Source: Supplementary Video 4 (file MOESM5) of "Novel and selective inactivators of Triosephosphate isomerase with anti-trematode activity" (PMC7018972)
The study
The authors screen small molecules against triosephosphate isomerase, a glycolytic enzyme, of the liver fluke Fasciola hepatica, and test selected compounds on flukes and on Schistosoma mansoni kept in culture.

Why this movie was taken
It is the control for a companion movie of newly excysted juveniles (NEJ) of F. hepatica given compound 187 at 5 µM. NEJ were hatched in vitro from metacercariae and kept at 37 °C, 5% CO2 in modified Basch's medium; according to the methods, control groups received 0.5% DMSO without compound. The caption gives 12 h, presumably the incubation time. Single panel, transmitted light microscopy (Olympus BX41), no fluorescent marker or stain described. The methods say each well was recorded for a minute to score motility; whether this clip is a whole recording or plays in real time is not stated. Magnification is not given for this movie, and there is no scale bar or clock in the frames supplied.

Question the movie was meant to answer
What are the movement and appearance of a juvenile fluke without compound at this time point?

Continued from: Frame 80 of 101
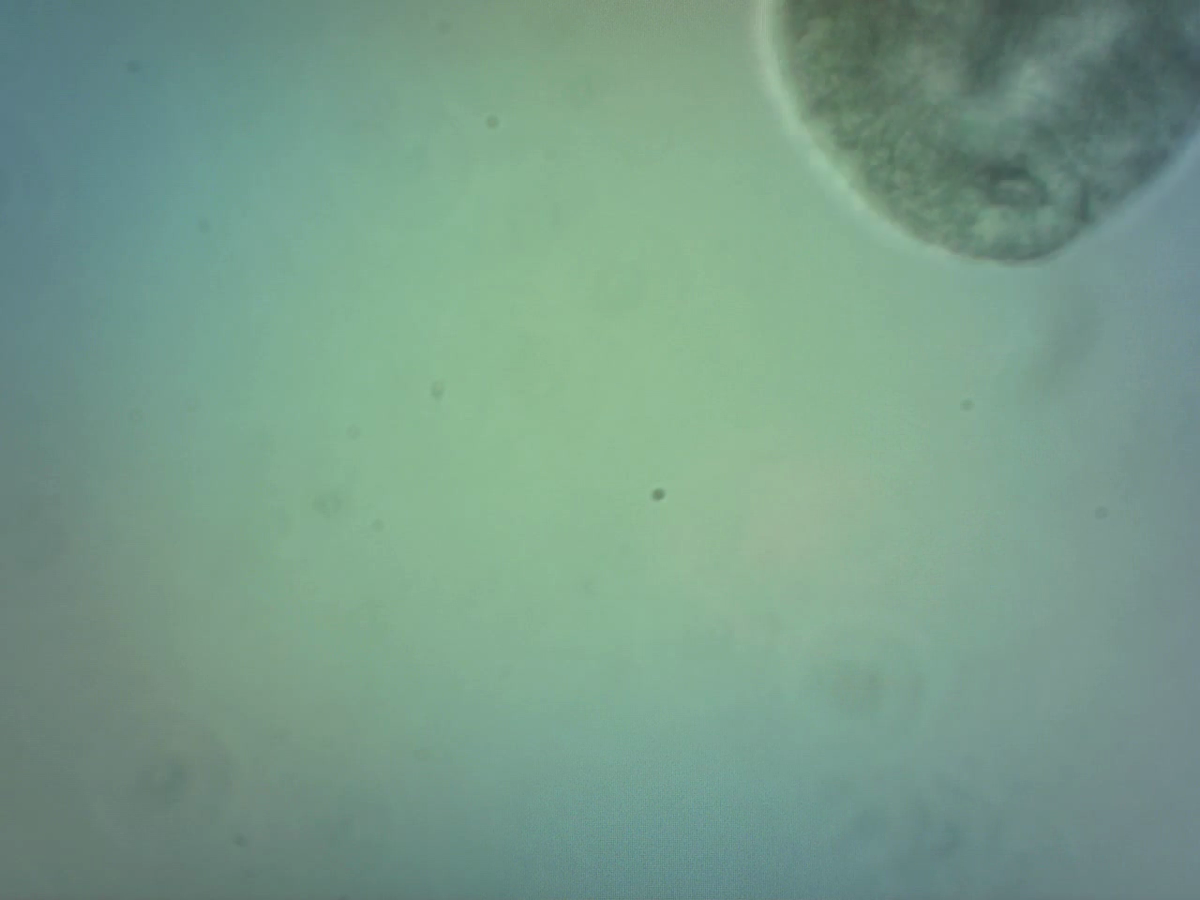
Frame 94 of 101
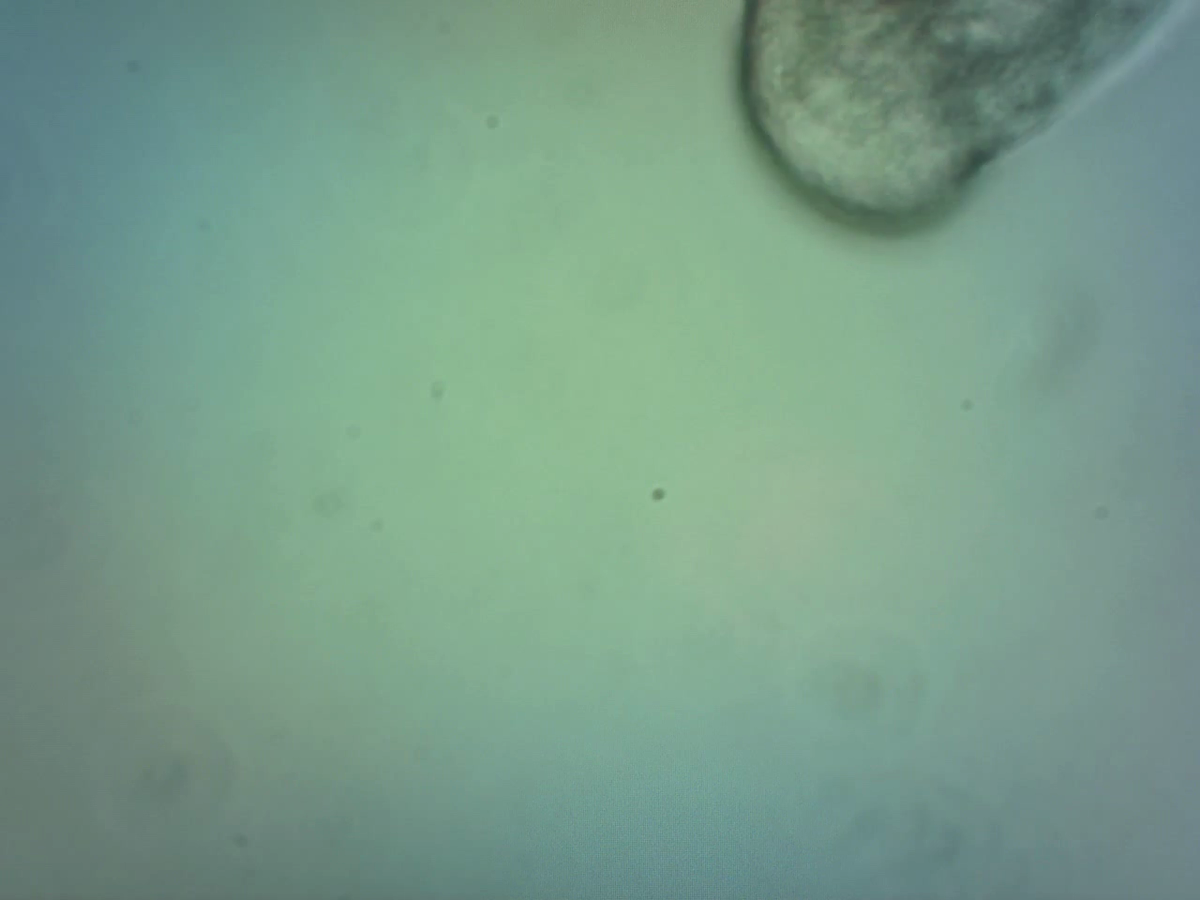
The juvenile finishes its fourth withdrawal and begins a fifth reach, so its muscles are still cycling. The head retreats past the stationary specks, with a brief halt, until only a shallow cap remains in view, the deepest withdrawal so far, as expected from longitudinal shortening, perhaps with pulling by the hidden body. It then edges forward, holds, slips back slightly and pushes out faster as a lopsided taper. The side notch I read as early tip tightening disappeared during the continued retreat, so it is weak evidence that the phases overlap.

No small knob is seen before this reach: the broad dome itself starts forward. Tip-first narrowing may therefore be usual rather than obligatory, although tilt could hide it. Advance then stalls as the tip rounds into a blunt lobe, spreading on one flank and notched on the other. Circular tone is probably easing at the tip, with local longitudinal shortening or constriction at the notch. The oral sucker remains a dark pit early in the retreat, then is lost as the margin turns dark and blurred, suggesting that the head has tilted, rolled or risen; the visible tegument remains continuous.

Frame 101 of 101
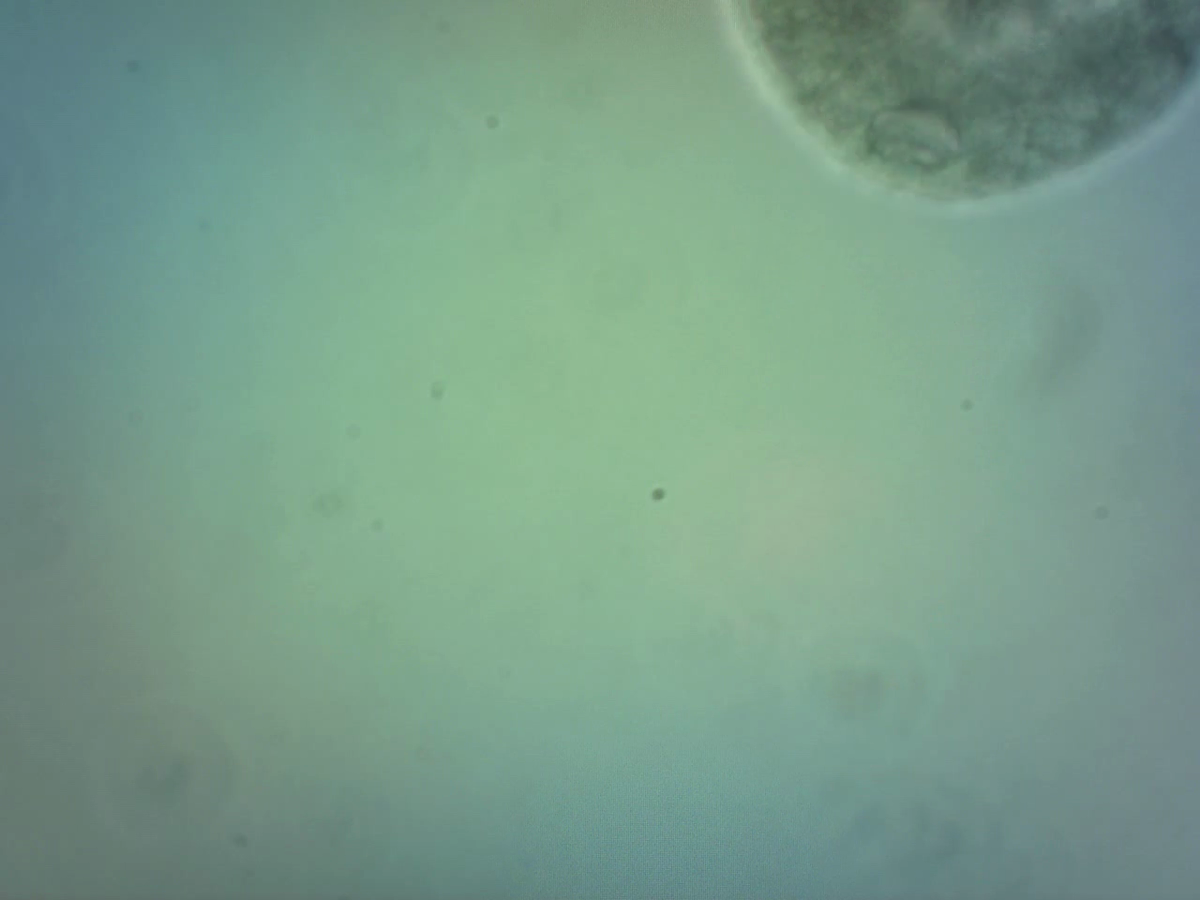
The juvenile completes its fifth reach and withdraws again, so its neuromuscular system is still cycling when the clip ends. The stall I described was only a pause: the forebody pushes out once more as a smooth column, but the length in view reaches only about three-fifths to three-quarters of that in earlier full reaches. Either this reach is weaker or the hidden body sits farther back. The tip then draws back slightly and holds nearly still while the head widens into a dome, before retreating in growing steps as the flanks spread. This again fits circular fibres yielding first and longitudinal shortening following, perhaps with pulling by the hidden body. A crosswise furrow appears behind the tip as broadening begins, probably body wall folding under local shortening, and then smooths out.

The oral sucker reappears as a dark oval, turns into a pale, rimmed circle and then flattens. Its own muscle may contribute, but the head also moves through focus.

Without compound, this worm therefore reaches, steers and withdraws repeatedly, with its visible tegument unbroken. One forebody cannot show whole-body travel or how much of the ATP comes from glycolysis.

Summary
A juvenile fluke has no rigid skeleton, so its body-wall muscles work against nearly incompressible tissue: circular fibres narrow and lengthen it, and longitudinal fibres shorten and widen it. Those muscle roles come from fluke biology; the movie shows only the shape changes. Times are frame numbers, because the clip has no clock, and about one frame in five repeats its neighbour wholly or partly, so one-frame pauses mean nothing.

The forebody starts extended (frame 1), withdraws into a bulb by about frame 10, then makes five reaches, farthest out around frames 20, 38, 54–59, 75 and 95. Each ends in withdrawal, the last still under way when the clip stops. The tip usually tightens before the forebody pushes out, and the head broadens before it retreats fast. The third and fourth reaches include clear sideways bends (54–58; 73), so the two flanks probably contract separately. The oral sucker changes outline throughout (24, 49, 62, 76, 101), through its own muscle, surrounding tissue, tilt or focus. The visible tegument stays continuous.

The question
Without compound, this juvenile moves vigorously: it extends, steers and withdraws its forebody repeatedly. The fifth reach is the shortest, showing about three-fifths to three-quarters of the earlier full reaches' length, but one short reach is not evidence of decline. Its visible tegument is smooth or finely rough, without blebs or peeling, and its tissue is granular. In the companion clip of a juvenile given compound 187, no comparable reach is visible, though that is one different worm. The movie answers the question partly. Frames 1, 24, 47, 76 and 101 show the alternation between long and retracted forms, and frames 24 and 76 show the surface and oral sucker best. The hind body and ventral sucker are never seen, so crawling and whole-body condition remain unknown. One worm, with uncertain playback speed, cannot give a motility rate, or show that glycolysis powers the movement.

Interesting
First, reaches recur about every 16–21 frames, and most begin with tip narrowing. This could reflect a rhythmic motor circuit that starts at the head. I am fairly sure of the repetition, but not of the circuit, and the fifth reach lacked a visible knob. Timed whole-body recordings of many worms, with and without blockers of neuromuscular signalling, would test it.

Second, the head bends during reaches. The worm may be sampling directions, but the bends could equally be undirected. I am confident of the bending and unsure of its purpose. Offering a gradient of host-derived cues and comparing bend directions would test this.

Third, the sucker folds or shrinks as the tip tightens at the start of a reach (33, 50–52, 68–71), but withdrawal does not close it consistently: it narrows in some withdrawals (42–44, 77–80), stays wide in others (25, 62) and opens again in the retracted head (48–49). A link between sucker muscle and the start of a reach is possible, but tilt and focus could mimic it, so my confidence is low to moderate. Fast volumetric imaging, with worms on a surface they can grip, would separate these.

